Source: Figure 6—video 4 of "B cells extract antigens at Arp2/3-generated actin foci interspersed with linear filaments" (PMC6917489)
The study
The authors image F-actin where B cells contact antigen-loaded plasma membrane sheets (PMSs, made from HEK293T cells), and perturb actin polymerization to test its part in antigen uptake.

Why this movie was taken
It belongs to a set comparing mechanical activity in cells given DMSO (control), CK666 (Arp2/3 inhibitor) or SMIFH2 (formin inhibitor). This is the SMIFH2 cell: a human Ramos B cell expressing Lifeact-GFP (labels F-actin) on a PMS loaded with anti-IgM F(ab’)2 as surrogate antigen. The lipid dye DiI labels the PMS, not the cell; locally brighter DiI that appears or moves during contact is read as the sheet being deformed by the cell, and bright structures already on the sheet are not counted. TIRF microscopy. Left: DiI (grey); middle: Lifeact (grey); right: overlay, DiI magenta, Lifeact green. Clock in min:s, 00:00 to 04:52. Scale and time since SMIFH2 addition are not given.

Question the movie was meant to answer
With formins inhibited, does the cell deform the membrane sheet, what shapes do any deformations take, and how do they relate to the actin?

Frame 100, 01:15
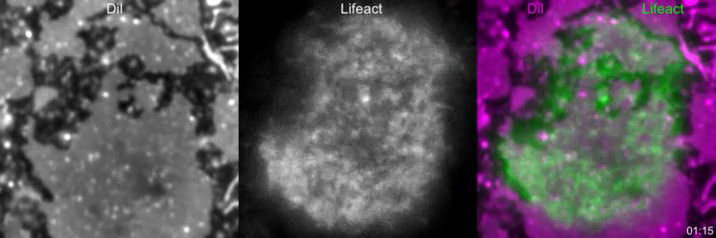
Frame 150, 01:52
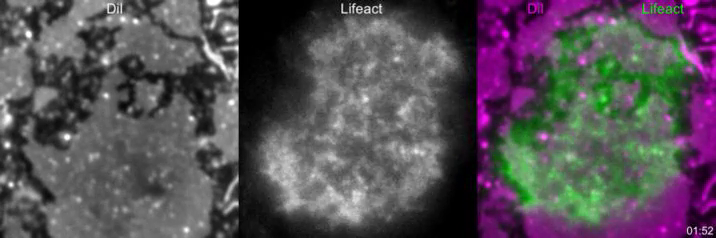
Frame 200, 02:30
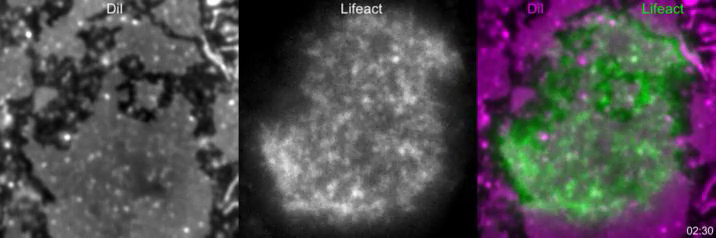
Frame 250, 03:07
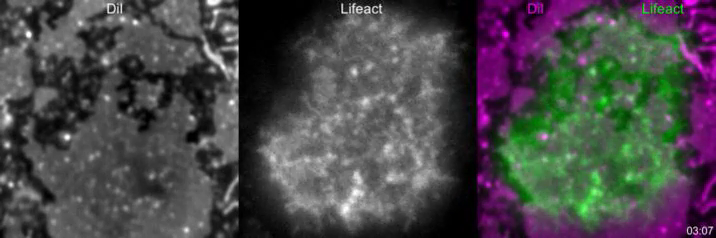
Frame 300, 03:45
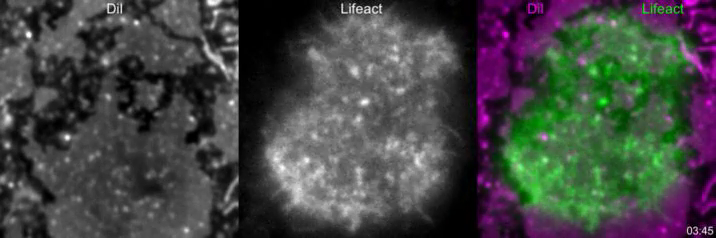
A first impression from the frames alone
A minutes-long actin focus is anchored at a hole in the sheet. Most interior foci here live for seconds, but the one at the hole stays from about 00:48 to the end and becomes compact and bright after about 03:30. It sits at a defect rather than on plain antigen-bearing membrane. This resembles a podosome-like or probing protrusion that enters a gap or grips a free membrane rim; that identity is a guess. Persistence despite SMIFH2 would fit a branched-actin core. The cell's membrane may sit closer to the glass in the hole, which would brighten Lifeact without more actin.

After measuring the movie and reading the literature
One long-lived actin spot at a torn edge
In one formin-inhibited B cell, one actin spot stayed for about four minutes on the rim of a growing tear in the antigen sheet, but minutes-long spots also sit on intact sheet and in other cells, so this one case does not show that holes anchor actin.

B cells tug on antigen-bearing membrane with short-lived actin foci. The first reader saw one focus that stayed for minutes at a hole in the sheet after formin inhibition, and guessed at a podosome-like structure. The limits come first: this is one focus in one SMIFH2 cell, and the test of whether holes lengthen focus life came out against it in this cell. Mechanism could not be tested.

The focus is real. It appears at about 43-47 s and is tracked for about 250 s at several thresholds, with the highest time-averaged contrast in the cell. Paired frames and DiI bleaching do not create it. Three details need correcting. It was bright by 53 s, faded near 150-190 s and recovered. It lies on the rim, mostly on the sheet side, moving to the edge after about 200 s; DiI beneath it then falls to 0.40-0.46, so it partly overlies the gap. And the hole grows: an arm opens from an upper gap from about 35 s, before this focus rises, and reaches the old hole at about 90-95 s. This focus did not start that arm, though a brief earlier actin patch lay near its path.

Does the hole explain the long life? Here 4 of 100 rim tracks exceed 60 s, against 14 of 266 far from gaps. In the untreated cell the figures are 15 of 180 and 10 of 356, a rim excess, including one near-rim focus lasting nearly five minutes. In the DMSO cell 0 of 41 rim tracks exceed 60 s; the CK666 cell has too little rim. None of 82 tracks well inside gaps exceeds 60 s. However, classified by local DiI, this focus counts as in the gap and that class is no shorter-lived, so a protrusion is not excluded. Gap Lifeact is sometimes slightly above sheet, by 3-8 grey levels, far less than the focus; a narrow dip toward the glass remains possible.

The passages and figures examined do not report foci at holes; Fig 6G shows this hole in DiI only. The paper already compares foci with podosomes, and Kumari et al. describe antigen-stabilised, invadosome-like B-cell patches.

My reading is a long-tail actin focus located at a torn rim. Arp2/3 content, gripping, protrusion and dependence on SMIFH2 are untested. Counting long foci at rims in many cells, with a membrane marker, would decide.

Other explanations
1) Rim-stabilised focus (about 20%). For: position, tearing alongside, rim excess in 1 of 3 other movies. Against: no excess in the main movie or video 2; video 1 is confounded by DiI tubules and spots at its edges.
2) Podosome-like protrusion into the gap (about 10%). For: size, persistence, shift of 2-4 px to the edge, DiI of 0.40-0.46 at the focus late on. Against: on the sheet side for most of its life; 0 of 82 tracks lying more than 2 px inside gaps (four movies; 12, 69, 1 and 0 tracks) exceed 60 s. In an earlier classification by local DiI rather than distance, this focus itself counted as 'in gap' and the gap class was not shorter-lived (2 of 14 over 30 s versus 26 of 196 intact), so the result depends on definition. Not excluded.
3) Cell membrane closer to glass (about 7%). Against: the focus (from 60 s) is 178-219 while gap Lifeact is 99-119 and sheet 103-112. For: gap exceeded sheet by 3-8 grey levels at 4 of 10 times, and a narrow local dip cannot be excluded. Over the whole cell gap is lower (100 versus 119).
4) Bleed-through, debris or tracking error (about 3%). Against: low DiI at the focus, bleed slope 0.03 outside the cell, late onset, fluctuation, movement, robustness to threshold.
ORDER: the upper arm's DiI drops from about 35 s, before this focus rises at about 47 s, so this focus did not start that arm. But a brief Lifeact patch near x133 y90 at about 17-26 s lay by the future arm; whether earlier actin started the tear is untested.

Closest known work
Nearest: PMC6599028 (opened, passages): B cells on antigen gels form central, protrusive, invadosome-like actin patches with phospho-cortactin but not vinculin, longer-lived with BCR-specific antigen. Same: stabilised B-cell actin spots. Differs: gel, no torn sheet rim; SMIFH2 not found in the passages read.
PMC6917489 (opened; source): Arp2/3 foci on sheets, podosome analogy; nothing found about holes.
PMC7070051 (opened, passages): fibroblast podosomes with protrusive cores on RGD membrane; different cell and ligand, no hole found in passages.
PMC8236648 and PMC4355629 (not opened, abstracts only): pod-like actin in germinal-centre B cells; WASP foci in T cells.
Left as new: only the position of one long-lived focus on a tear's rim.

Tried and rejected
Came out against a hole effect: lifetime by distance from gap in the main movie and video 2, and occupancy in the main movie (1.1% within 6 px outside the rim versus 1.6% beyond 20 px).
Came out for one: video 1 occupancy (2.8-3.0% versus 0.7%). Video 3 gave 0.8-1.8% near rims versus 0.8% far, on too few pixels.
Rejected: whole-gap TIRF brightening, DiI bleed-through, fixed debris, and this focus starting the upper tear arm. Long 'foci' at y 18-21 in a first pass on video 1, near the panel labels, were discarded by masking the top rows.
Not run: a formal significance or shuffle test (tracks within one cell are not independent; one SMIFH2 cell), and the marker and z tests, which these data cannot give. Positive check: the same tracker finds the visible focus and a rim excess in video 1.

